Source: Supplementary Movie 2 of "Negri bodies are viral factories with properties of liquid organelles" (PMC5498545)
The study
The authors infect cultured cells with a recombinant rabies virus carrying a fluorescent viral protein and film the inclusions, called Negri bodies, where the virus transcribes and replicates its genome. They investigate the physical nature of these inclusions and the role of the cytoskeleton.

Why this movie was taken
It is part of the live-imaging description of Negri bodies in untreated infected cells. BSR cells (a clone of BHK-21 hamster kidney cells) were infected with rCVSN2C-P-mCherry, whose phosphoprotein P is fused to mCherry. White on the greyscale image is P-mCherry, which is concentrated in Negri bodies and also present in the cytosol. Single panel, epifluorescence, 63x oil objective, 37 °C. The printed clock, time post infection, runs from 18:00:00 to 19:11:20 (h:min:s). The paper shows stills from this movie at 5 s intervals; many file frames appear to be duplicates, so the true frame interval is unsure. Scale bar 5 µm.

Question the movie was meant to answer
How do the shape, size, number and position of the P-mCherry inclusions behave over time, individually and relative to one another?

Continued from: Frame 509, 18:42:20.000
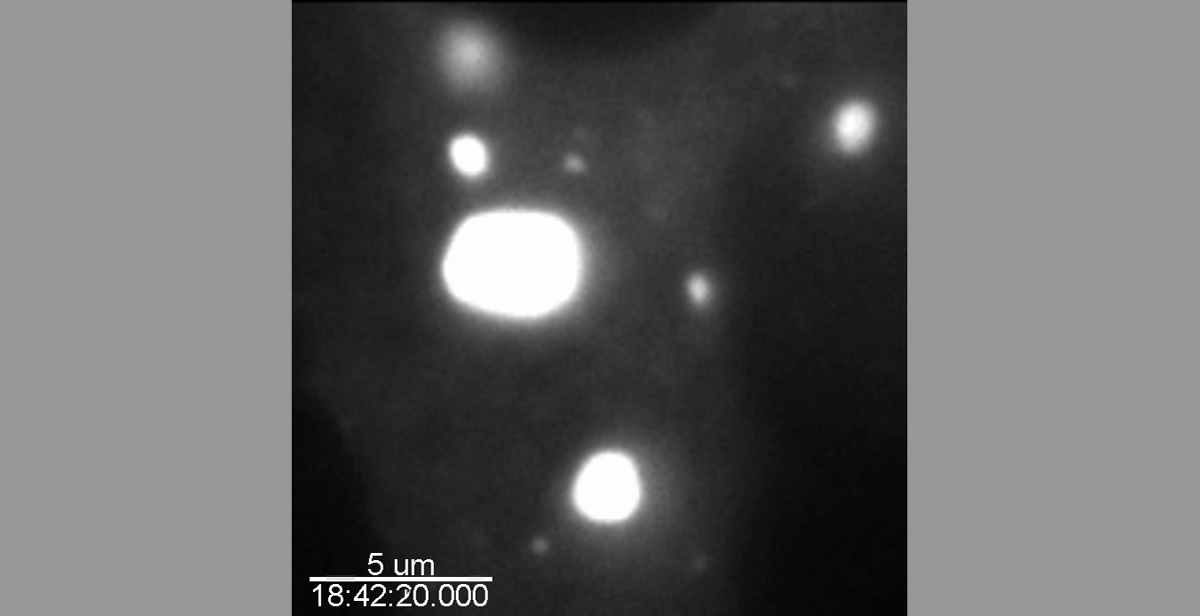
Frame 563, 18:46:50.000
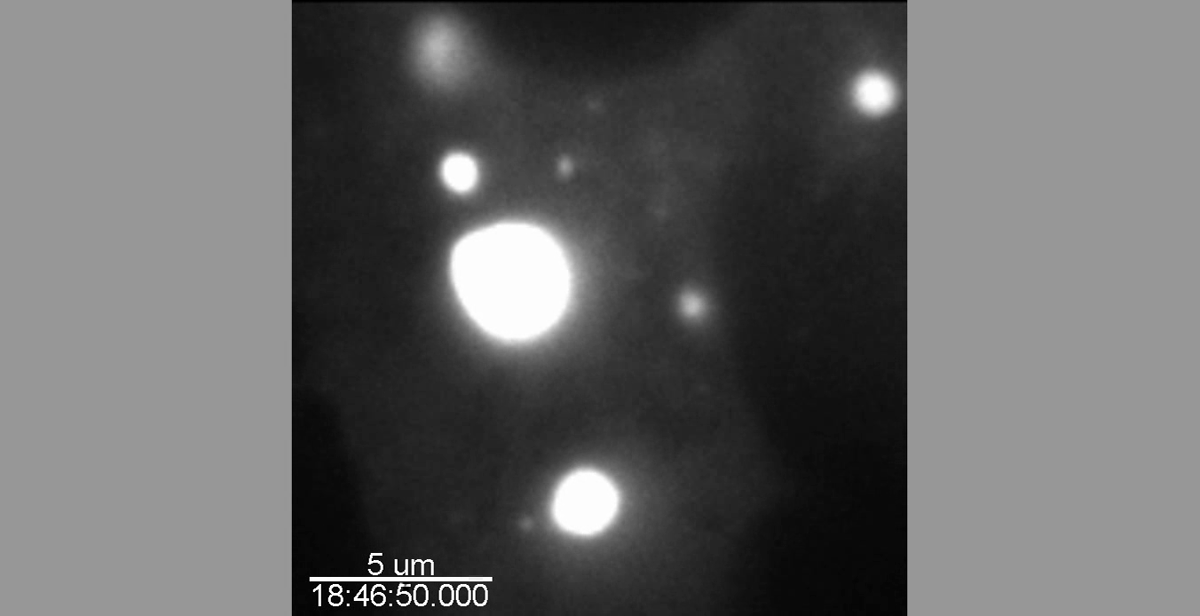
The largest Negri body relaxes out of its flattened state, so the dent and flat sides were temporary, as expected when surface tension recovers a fluid's shape after local stress. A shallow dent still marks its flank facing away from the bright droplet at 18:43:00, but it is nearly round by 18:43:50. It then stretches again, tapers on that same side into an egg by 18:46:00, and ends about 3.3 µm across with one blunt corner. The 2 µm body passes through oval, pear and triangular shapes before becoming almost perfectly circular.

The far-side fusion product is drawn into a pear by 18:44:50, looks nearly two-lobed from 18:45:20 to 18:45:40, and is round by about 18:46:20. No partner approaches it beforehand and its total fluorescence does not clearly rise, so pinching and recovery of one droplet is more likely than a new fusion.

A faint punctum comes within roughly 0.7 µm of the largest body, then retreats, and the bright droplet also stays separate. The two large bodies remain about 6.4 µm apart, so nothing suggests long-range attraction.

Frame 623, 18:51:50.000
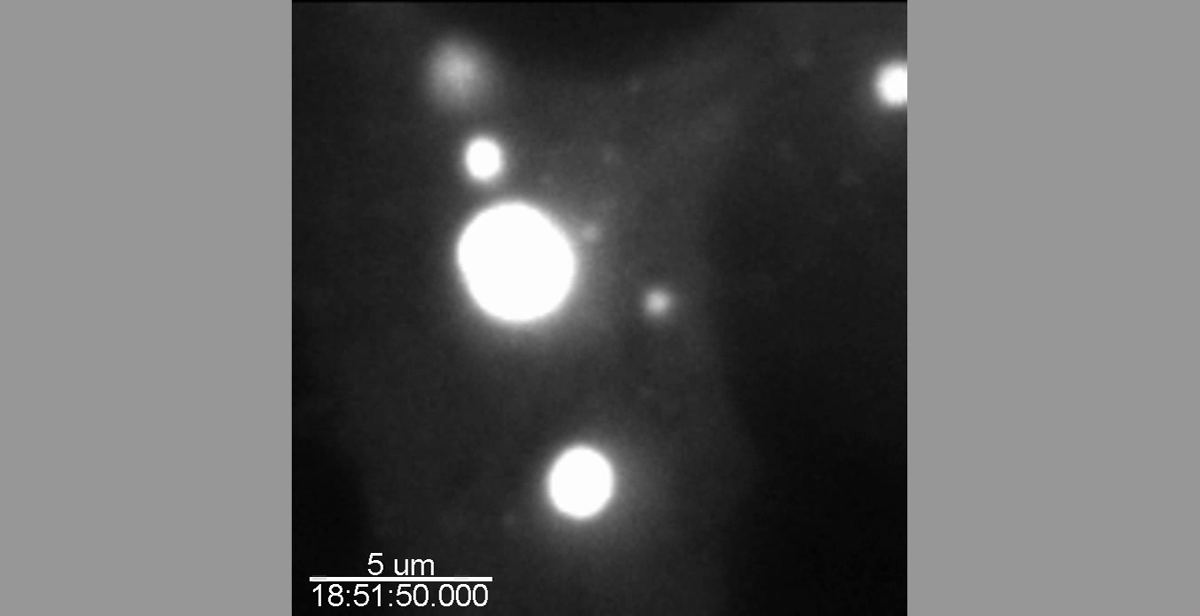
The largest Negri body gathers small P-mCherry puncta near its edge, yet no uptake is shown. One closes in during the first 2.5 min, and one lies at the rim at 18:51:00 and still 50 s later, though puncta cannot be followed with certainty. They may be small droplets or nucleocapsids, at a different depth or held back by intervening cytoplasm.

A dim droplet moves about 1 µm toward the largest body, becomes two-lobed at 18:51:00 and is compact by 18:51:50. It may have merged with a faint neighbour, or been stretched or motion-blurred while moving; no incoming partner is clear.

Shape recovery continues: the largest body stretches obliquely to roughly 3.7 by 3.1 µm at 18:48:30, turns angular, then is nearly round, while the 2 µm body switches from a squat to an upright oval before rounding. Both shift about 0.5 µm together, so cell movement or stage drift explains that step, and they stay about 6.3 µm apart. The bright droplet approaches but remains separate, and the far-side fusion product keeps deforming as it starts to leave the field.

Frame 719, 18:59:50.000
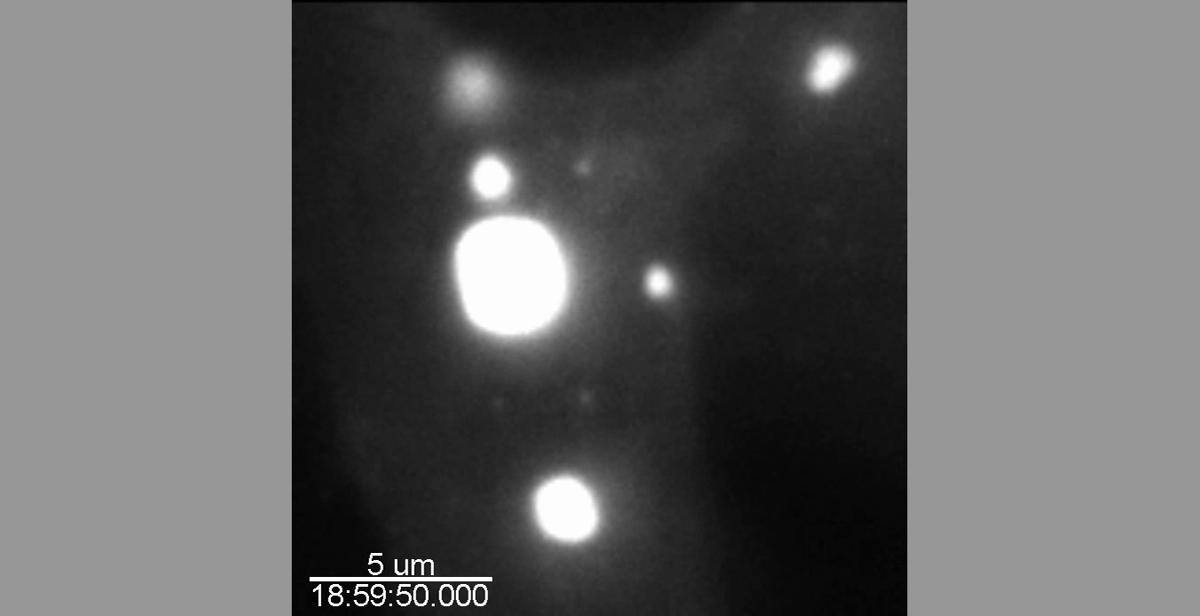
Two P-mCherry puncta fuse with each other and their product then fuses with a small Negri body, so these puncta behave as tiny liquid droplets. One of them leaves the largest body's rim, lies about 1.3 µm from the other at 18:53:40, forms one elongated spot with it at 18:53:50 and is compact by 18:54:00. That product then closes on the dim droplet, from 1.1 µm at 18:57:40 to a two-lobed body at 18:57:50 and one brighter body by 18:58:00. Each time the product carries roughly the summed fluorescence of its partners, as merging would give and loss of focus would not. Joining takes only 10–20 s, fast because the bodies are so small.

The bright droplet joins the largest body's outline from about 18:54:20 to 18:54:50 but keeps its own centre about 2.4 µm away and is separate again by 18:55:10. Glow or overlap in depth could create this bridge, so a bright neck alone does not prove fusion; the earlier absorption by the largest body rests on the droplet's disappearance and the bulge it left.

The largest body remains oval for several minutes, then broadens into a rounded square, while the 2 µm body recovers from a triangle. They end about 6.6 µm apart, still showing independent reshaping without attraction.

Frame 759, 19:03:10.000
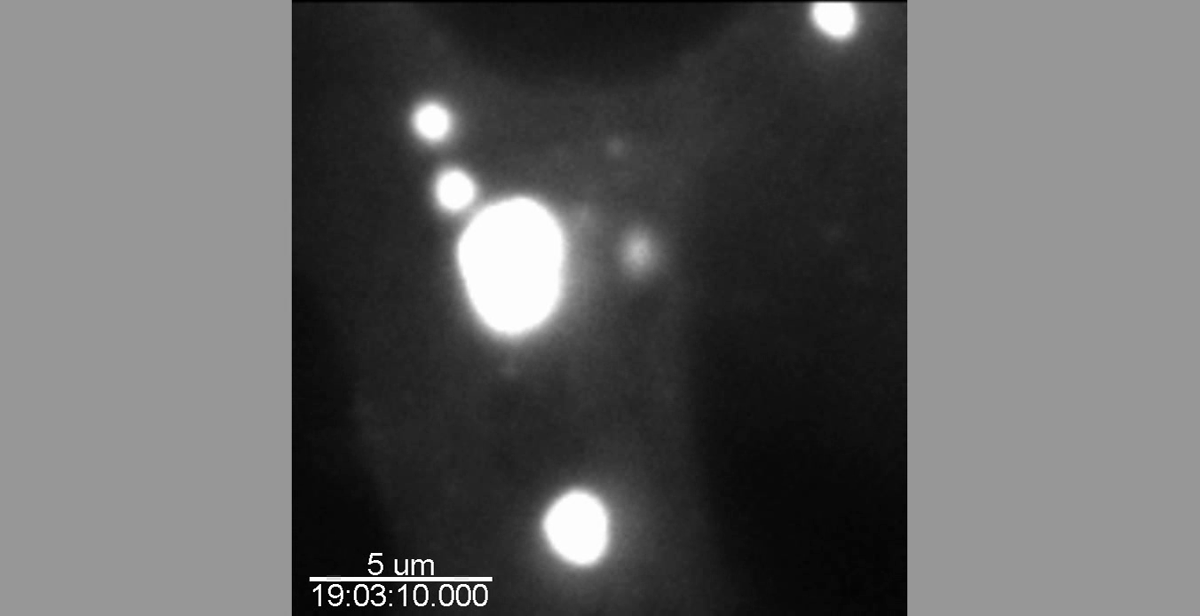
The largest Negri body and its bright neighbour now lie almost touching for about three minutes without merging, so near-contact can last without fusion. The droplet reaches the rim by 19:00:20, appears to join it at 19:01:00, then shifts around the edge and stays a distinct round body. The two may sit at different depths, or a thin layer of cytoplasm or membrane may keep them apart. The host's facing side is flattened at 19:01:30 and again at the end, which would fit something pressed between them, but is not proof.

The largest body keeps yielding to stress: it tapers away from the droplet at 19:01:00, broadens, tapers again by 19:02:40, and ends at about 3.8 by 2.9 µm. The 2 µm body turns triangular and rounds up by 19:02:00; the two end about 7.4 µm apart, their widest separation noted.

The blurred droplet beyond the bright one becomes sharp as the one on the opposite flank blurs, so they changed focus rather than P content.

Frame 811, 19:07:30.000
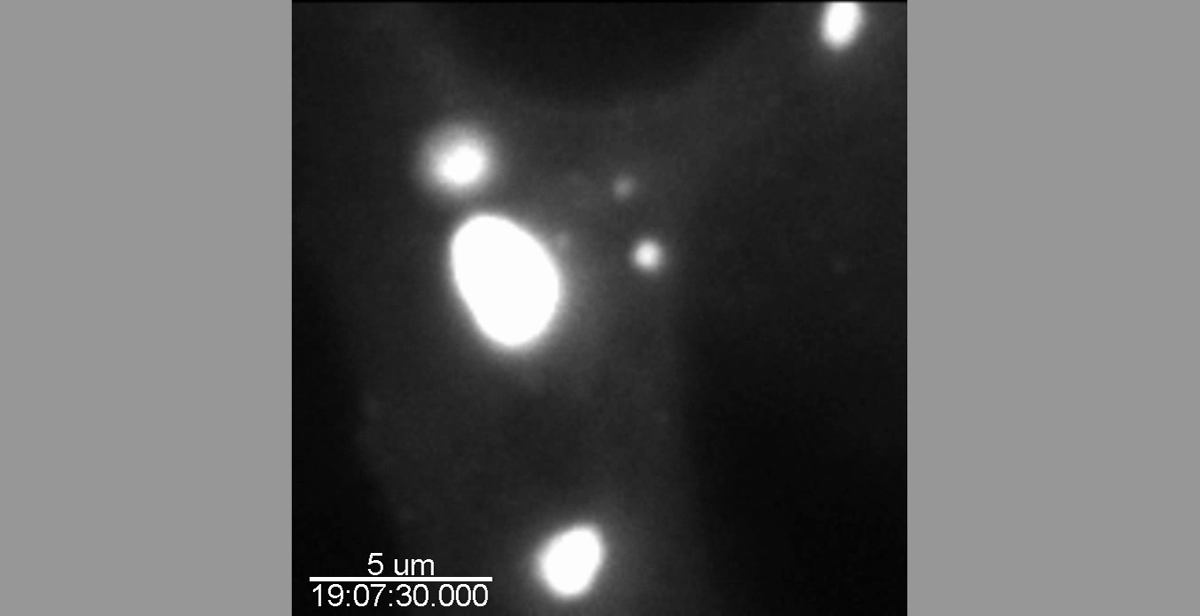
Two small Negri bodies fuse beside the largest one, giving the clearest liquid coalescence so far: both partners are bright and can be followed through contact. The droplet that had lingered at the largest body's rim moves off by 19:05:20, when it and its neighbour are still about 2.6 µm apart. By 19:06:00 they form a dumbbell with a bright neck, by 19:06:40 a short oval, and by 19:07:30 one round body. Overlap in depth would not readily give this ordered neck filling and rounding, although the product ends blurred. Surface tension probably drives the relaxation, opposed by the droplets' viscosity, over roughly a minute and a half or less.

That droplet fuses with this neighbour but not with its long-standing large one, so it was fusion-competent; depth or intervening cytoplasm probably kept it off the large body.

The largest body rounds up by 19:04:40, becomes angular, then stretches obliquely to about 3.8 by 2.7 µm. The 2 µm body also keeps reshaping, and the two now lie about 7.8 µm apart.

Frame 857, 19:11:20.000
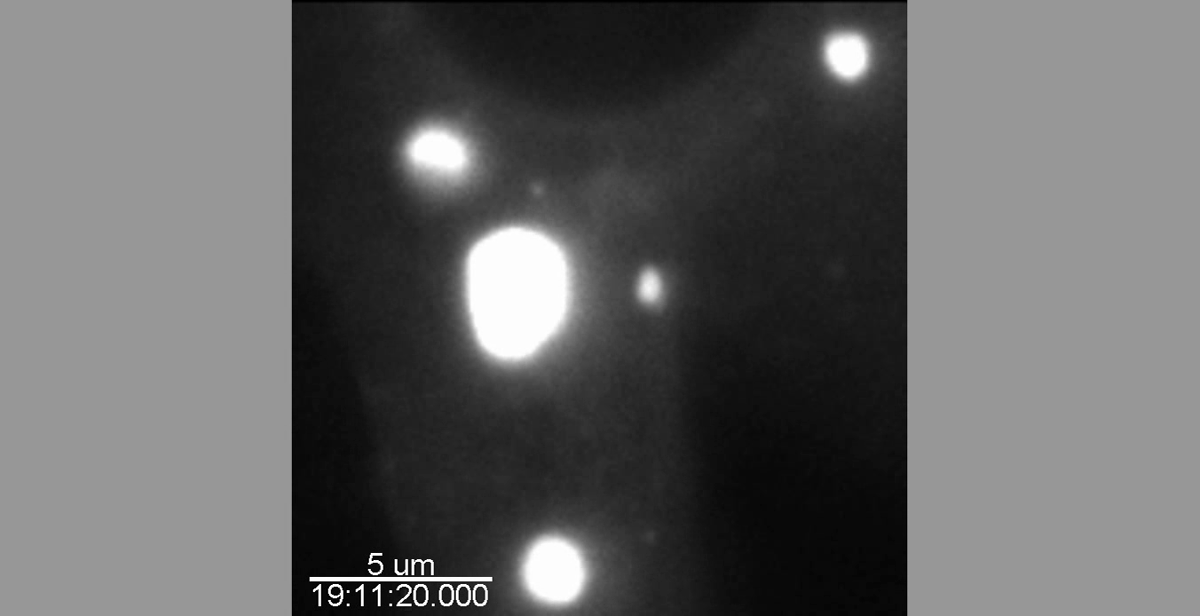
The newly fused Negri body stays a single compact droplet, confirming the coalescence I inferred at 19:07:30. It is sharp and single by 19:08:10, nearly round at 19:08:40 to 19:09:20, then becomes oblong and partly blurs while backing off from the largest body.

The largest body rounds partly, then ends flat-sided at about 3.7 by 2.9 µm. The 2 µm body loses its corners and ends nearly circular, about 7.7 µm away, and the far-side body also rounds up. Local stress and surface tension thus still compete in each. Faint puncta around the largest body come and go without visible uptake.

Over 71 minutes, the inclusions act like viscous liquid droplets: they deform reversibly and occasionally fuse. The two large bodies jostle independently from moment to moment and never meet, and the largest shows no lasting growth. The cell itself has changed around them: one flank of P-rich cytoplasm has drawn in by about 5 µm and a rounded P-poor region, probably the nucleus, has pushed about 2.5 µm into view. The 2 µm body's long drift across the cell ran alongside that retreat, so the cell's change of shape probably moved it. Testing whether P exchanges with the cytosol would need photobleaching, and identifying the deforming forces would need cytoskeletal drugs.

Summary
Rabies virus concentrates its phosphoprotein P, and from other work N, the polymerase and viral RNA, into Negri bodies, where the genome is transcribed and replicated. In this cell, a roughly 3.3 µm body, a 2 µm body and several smaller ones share a cytosol holding dilute P-mCherry. Throughout 71 minutes, the larger bodies are pushed into ovals, corners, teardrops and flat-sided forms, then often round up within a minute or two. Surface tension probably restores them against local pushing by unlabelled structures. Small bodies wander and repeatedly coalesce: three neighbours become one by 18:20:50, a satellite joins a droplet at 18:23:10, a two-lobed pair at 18:30:40 is one round body by 18:32:00, the largest absorbs a small neighbour from 18:34:20 to 18:35:00, two puncta fuse at 18:53:50 and their product joins a small droplet at 18:58:00, and two bright droplets form a dumbbell at 19:06:00 and one round body within about a minute. Larger pairs take longer to round up than tiny ones. Meanwhile the P-rich cytoplasm narrows by about 5 µm and the 2 µm body is displaced with it. The two large bodies never touch, ending farther apart than they began (about 5.6, then 7.7 µm).

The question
The movie answers this largely. Shape: individual bodies deform and recover repeatedly, as in the 2 µm body's change from a teardrop at 18:25:30 to a near-circle at 18:28:10. Size: the largest's projected area fluctuates between about 7.4 and 9.2 µm² without lasting growth, and fusion products carry roughly their partners' summed P-mCherry where this could be measured, though saturation hides small changes. Number falls through about eight fusions, although focus loss and bodies entering the field make exact counts unreliable. Position: the two large bodies jostle independently from one moment to the next and show no steady attraction, but the 2 µm body's net 5.6 µm displacement, against about 1.8 µm for the largest, accompanies the retreat of the nearby cell flank. This supports viscous liquid droplets; molecular exchange and the source of the forces are not tested.

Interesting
Fusion can be delayed at apparent contact. A satellite sits against a droplet for over a minute before merging at 18:23:10, and another droplet stays almost against the largest body until about 19:03:10, yet soon fuses with a different neighbour. Membrane or cytoskeleton may separate them, or simply depth; late in infection, Negri bodies are known to gain a double membrane and lose their spherical shape (PMC9767369). Confidence is moderate in the delay, low in its cause. Fast three-dimensional imaging with membrane and actin labels would test this.

Faint P-mCherry puncta linger at Negri body rims, as at 18:51:50. Two of them fuse with each other and then with a droplet, so at least these are probably tiny condensates. Others may be nucleocapsids, which are known to be ejected from Negri bodies and moved along microtubules (PMC9767369); no ejection is shown here. Labelled genomic RNA and single-particle tracking would separate the two kinds.

The cell's own change of shape may set where large Negri bodies go. From 18:28 to 18:47 the nearest flank and the 2 µm body both move roughly 3 µm the same way, while the opposite flank stays put. The parallel is visible, the causal link a guess; plasma-membrane and nuclear dyes with a wider field would decide.

